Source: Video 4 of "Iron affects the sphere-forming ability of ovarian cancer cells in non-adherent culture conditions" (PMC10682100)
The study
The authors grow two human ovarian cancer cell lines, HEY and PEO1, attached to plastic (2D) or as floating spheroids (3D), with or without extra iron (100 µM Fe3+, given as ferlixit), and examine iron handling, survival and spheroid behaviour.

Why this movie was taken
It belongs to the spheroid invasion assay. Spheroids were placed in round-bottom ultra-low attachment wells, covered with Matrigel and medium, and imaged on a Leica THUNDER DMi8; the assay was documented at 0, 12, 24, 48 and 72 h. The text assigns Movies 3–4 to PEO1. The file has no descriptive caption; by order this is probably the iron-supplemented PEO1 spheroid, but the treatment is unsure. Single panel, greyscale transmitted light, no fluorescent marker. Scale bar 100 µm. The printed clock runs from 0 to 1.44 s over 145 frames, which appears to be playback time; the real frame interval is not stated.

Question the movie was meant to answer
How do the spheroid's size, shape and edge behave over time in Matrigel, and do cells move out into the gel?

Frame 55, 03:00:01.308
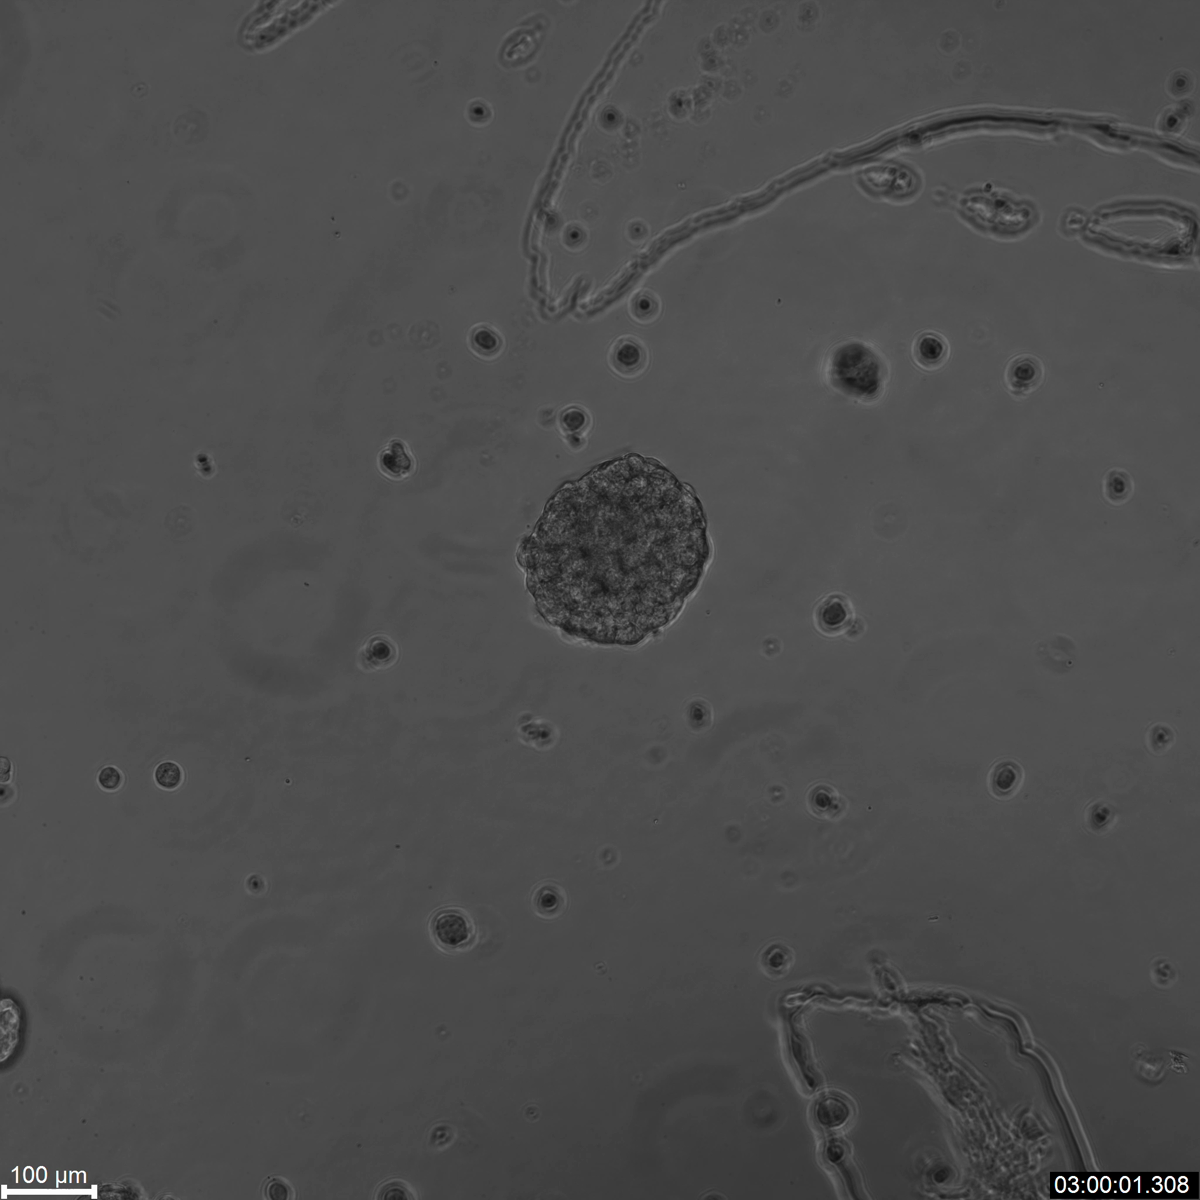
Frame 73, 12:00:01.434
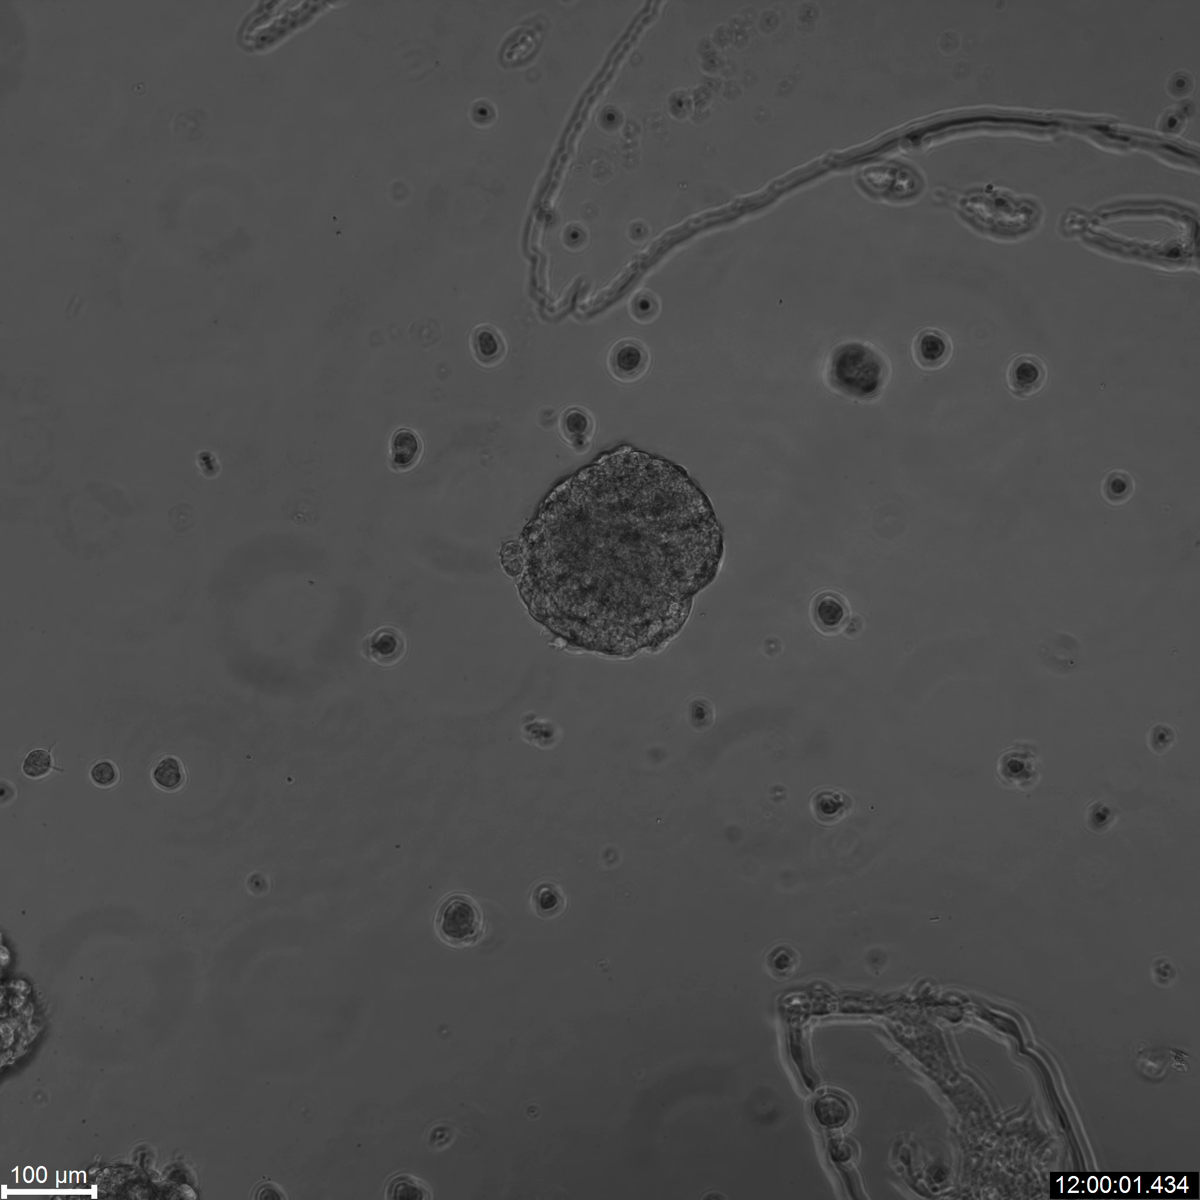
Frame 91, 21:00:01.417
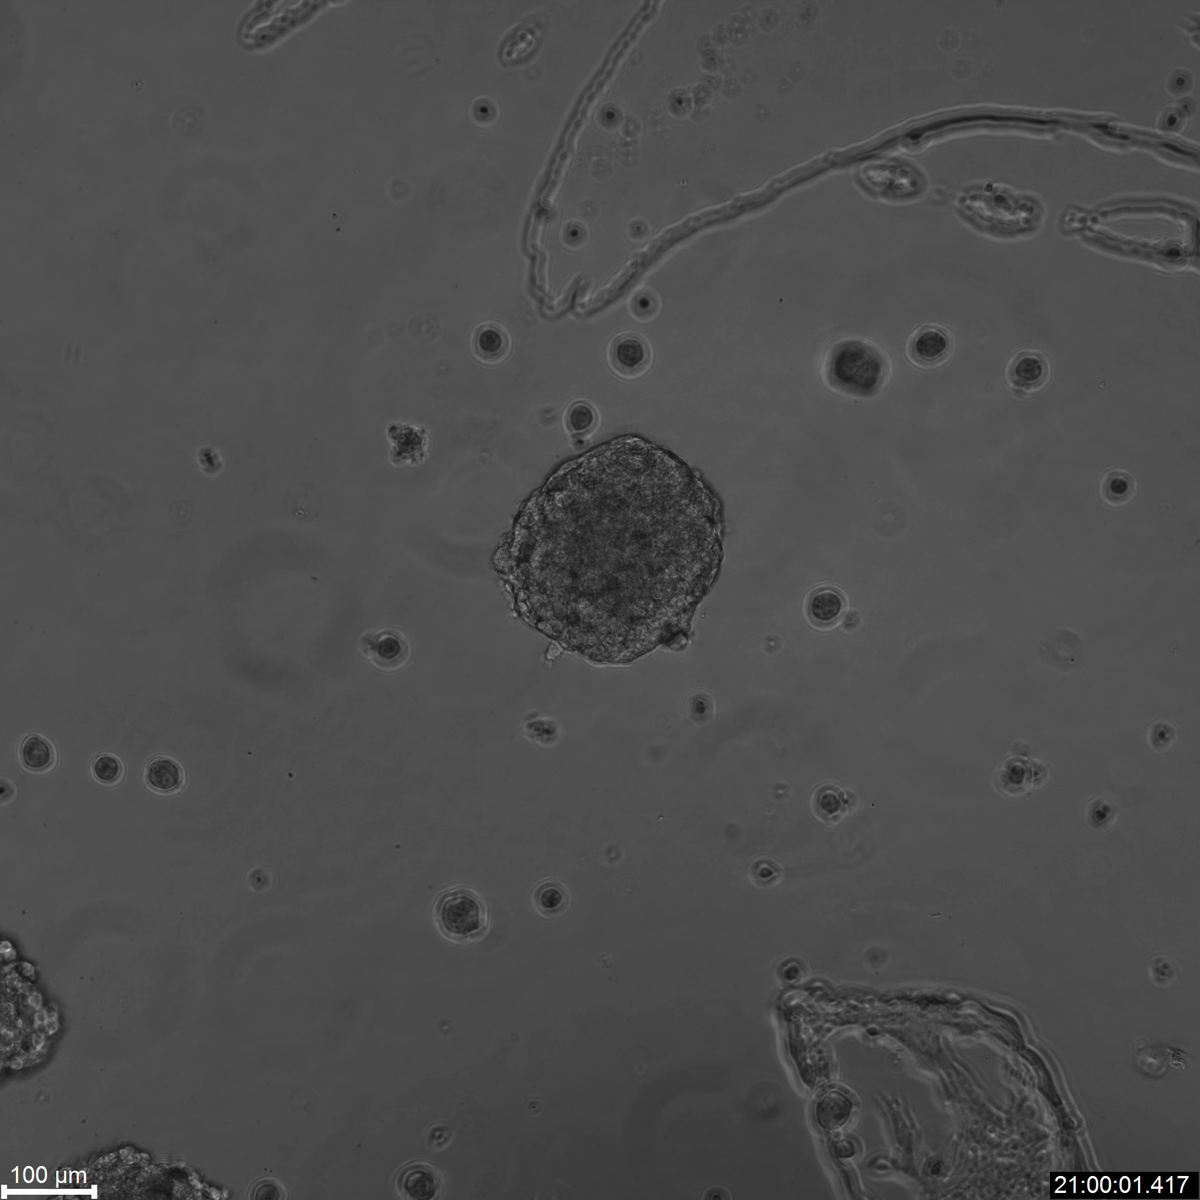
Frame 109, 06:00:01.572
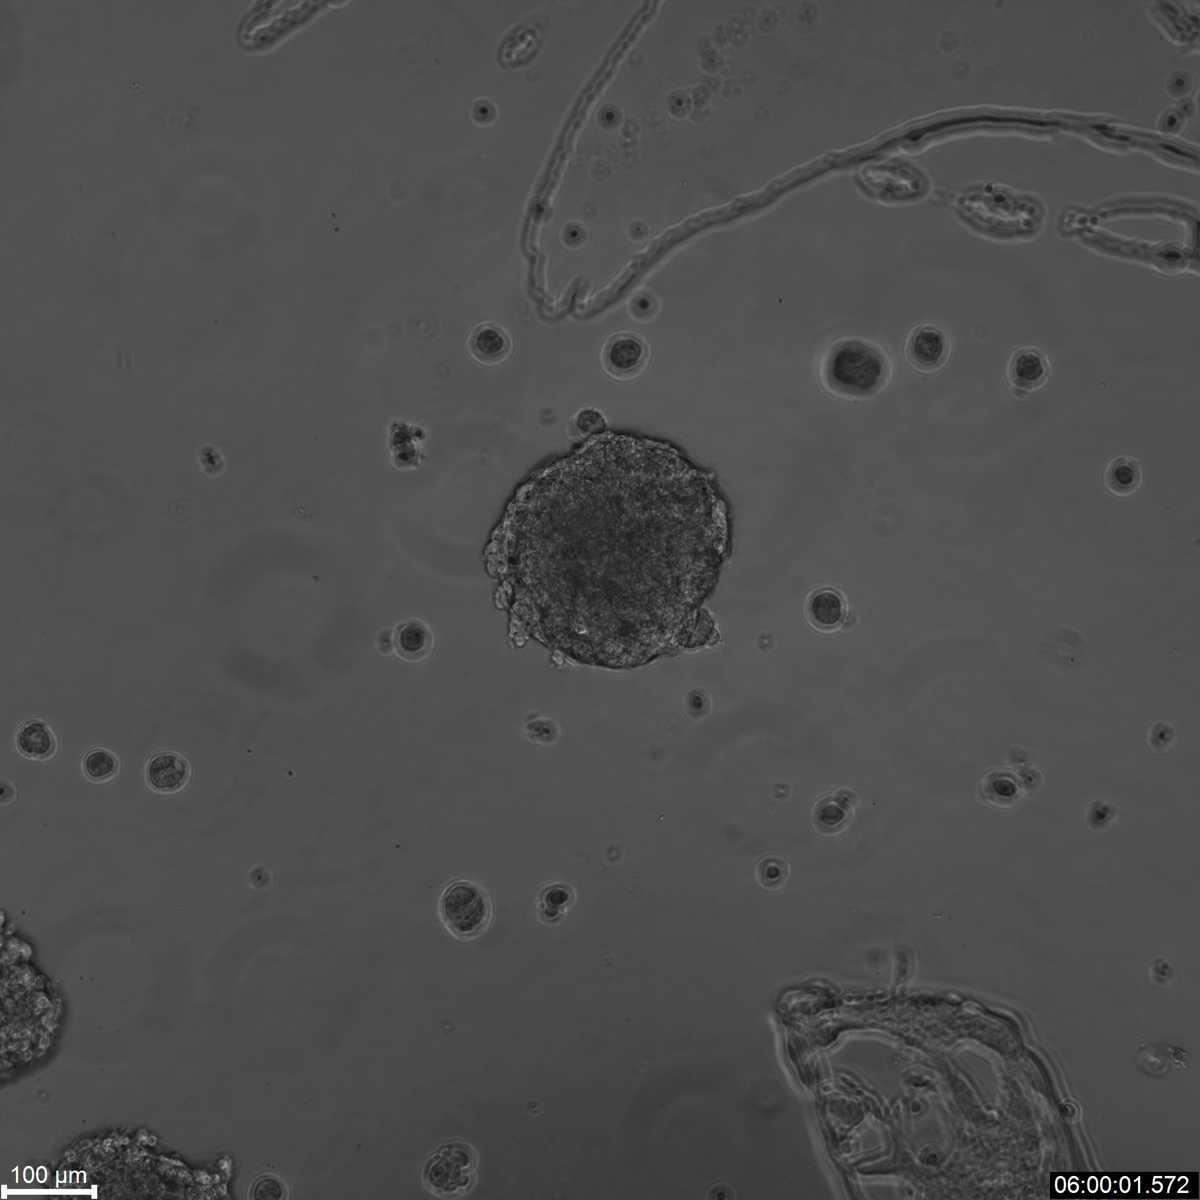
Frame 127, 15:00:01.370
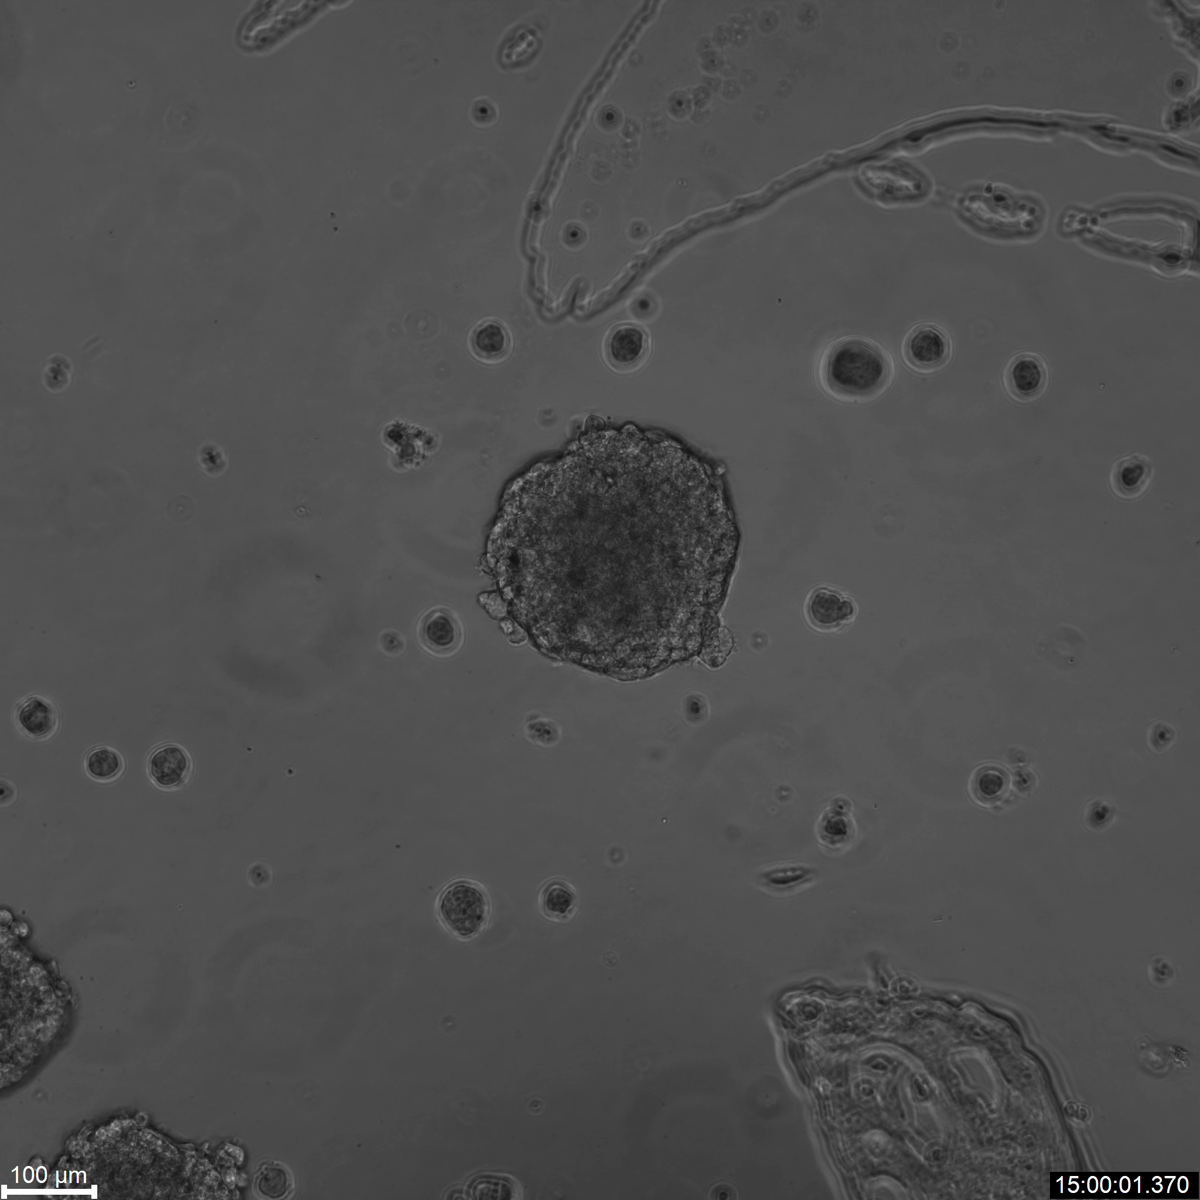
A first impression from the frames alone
The spheroid expands without pushing its near neighbours outward. Seen: the spheroid's radius grows by about 45-50 µm after 18 h, yet bodies and faint particles close to its rim keep nearly the same positions. The particle beside the lobe even appears to shift about 10 µm toward the spheroid. The captured neighbour hardly moves toward the centre; the advancing rim mainly reaches it. Knowledge: a mass that grows by pressing on an elastic gel should displace nearby markers outward, most strongly at the surface. Inference: the cells may degrade or take in the matrix at the rim, pull on it while they grow, or sit in a soft or poorly attached gel layer. If so, the spheroid makes room by local remodelling, a form of collective advance that counting strands or escaped cells would miss. The particles may lie in another plane, which is the main weakness.

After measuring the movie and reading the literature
Growing tumour spheroid does not push neighbours outward
As a ball of ovarian cancer cells grew by about 50 µm in radius under a gel, none of the nine nearby specks and cell clumps that could be followed was pushed clearly outward and several moved inward, but they lie at unknown depths, so the movie cannot say how the ball made room.

What is untested comes first: depth, matrix state and force cannot be read from this movie, so it shows that neighbours were not pushed, not why.

The PEO1 spheroid sheds no strands; it enlarges as a compact mass. From frame 38 to 145, at 30 minutes per frame, its equivalent radius rises by about 54 µm. None of nine followed neighbours moved outward by half of what a coupled, incompressible gel would predict. Three are small markers 180-200 px from the centre: measured against the plate they move 12-18 px inward, where 14-17 px outward was expected. The whole gel also drifts. With that removed, two stay inward and one is still; under 18 alternative drift references none approaches the expected push. The tracker recovers an injected push almost exactly. Six cell bodies also fail to move outward, but being alive they may crawl. The lower-left colony, which travels about 75 px toward the spheroid, leaves a fragment behind.

Video 3, the other PEO1 spheroid, agrees: none of four bodies moves outward, and a small one is overrun in projection. The HEY movies could not test it.

Some results go against a simple reading. Five markers at 274-360 px show a slight outward residue after drift subtraction, and the combined fit is too wide to decide. Two automatic tracks near the rim read outward, though they lie on empty background. The faint debris pair the first reader used stays with the plate and is not evidence.

The likeliest cause is layering. A speck that stays with the plate lies 53 px from one that drifts with the gel, and the captured neighbour sharpens late and then overlaps the spheroid. Spheroids were spun down before the gel set, so growth along the floor or upward need not move gel sideways. Traction is the main rival: two markers move inward mostly after frame 91, when a lobe appears, but a third hardly does. Degradation has no direct support here, and other ovarian lines cross Matrigel with MMPs blocked.

The passages and figures opened do not report gel or neighbour motion; the PEO1 invasion figure, S2, could not be opened. The nearest paper saw no outward deformation around any of its spheroids in collagen. What is left as new is only the setting: two PEO1 spheroids under Matrigel. Beads in the rim plane with z-stacks would decide it.

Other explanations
1. Traction offsets growth: about 28%. For: between frames 91 and 145 the lobe particle moves 20 px and the round body 9 px inward; inward-only deformation is reported around spheroids in collagen. Against: the debris moves only 2 px in that period; few markers; the LL colony leaves a fragment behind, which suggests crawling and not passive carriage by gel.

2. Degradation or uptake of matrix at the rim: about 10%. For: rim advances without outward motion. Against: no direct evidence; other ovarian lines, HEY included, cross Matrigel with MMPs blocked; PEO1 not tested in the passages read.

3. Growth pushing a coupled in-plane gel: about 4%. For: the slight outward residue at 274-360 px after drift subtraction. Against: 0 of 3 near markers reach half the predicted push under any of 18 drift references, with a working positive control.

4. Tracking error or stage drift: about 3%. Against: plate features shift only about 3 px, and sheets viewed by eye agree.

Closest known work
PMC7192581 (opened, passages), nearest: notes that growth could push matrix outward, yet no spheroid or cell type studied showed outward deformation. Same: no outward displacement. Differs: collagen, full deformation fields. Left as new: only the setting, two PEO1 spheroids enlarging under Matrigel, with 13 sparse markers and no depth.

PMC4366230 (opened, passages): tumorigenic aggregates in Matrigel coalesce through contracting cell cables. Same: small colony approaches a large mass. Differs: days to weeks, cables, none seen here.

PMC2645686 (opened, passages): opposite case, agarose progressively compressed around growing spheroids.

PMC2519089 (opened, passages): Matrigel entry by ovarian lines largely without MMPs.

PMC5338862 (abstract only): melanoma coalescence in Matrigel.

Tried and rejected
- First masks swallowed neighbours; replaced.
- Near markers were chosen by hand, so all ten automatic tracks within 250 px were re-examined: three are the gel markers used; two that read outward lie on featureless background; the other five stay within 4 px of the plate and are plate-bound or too faint.
- Global drift + 1/r² fit was too uncertain to separate push from pull.
- Template tracks on growing bodies slipped, so centroids were used; the Video 3 batch printed no numbers and was redone; its adjoining colony was judged by eye and its small body was dropped after frame 124.
- Video 1: a body moves about 77 px toward the HEY spheroid, but background features shift up to about 110 px and tracks are poor. Not used. Video 2 was not measured.

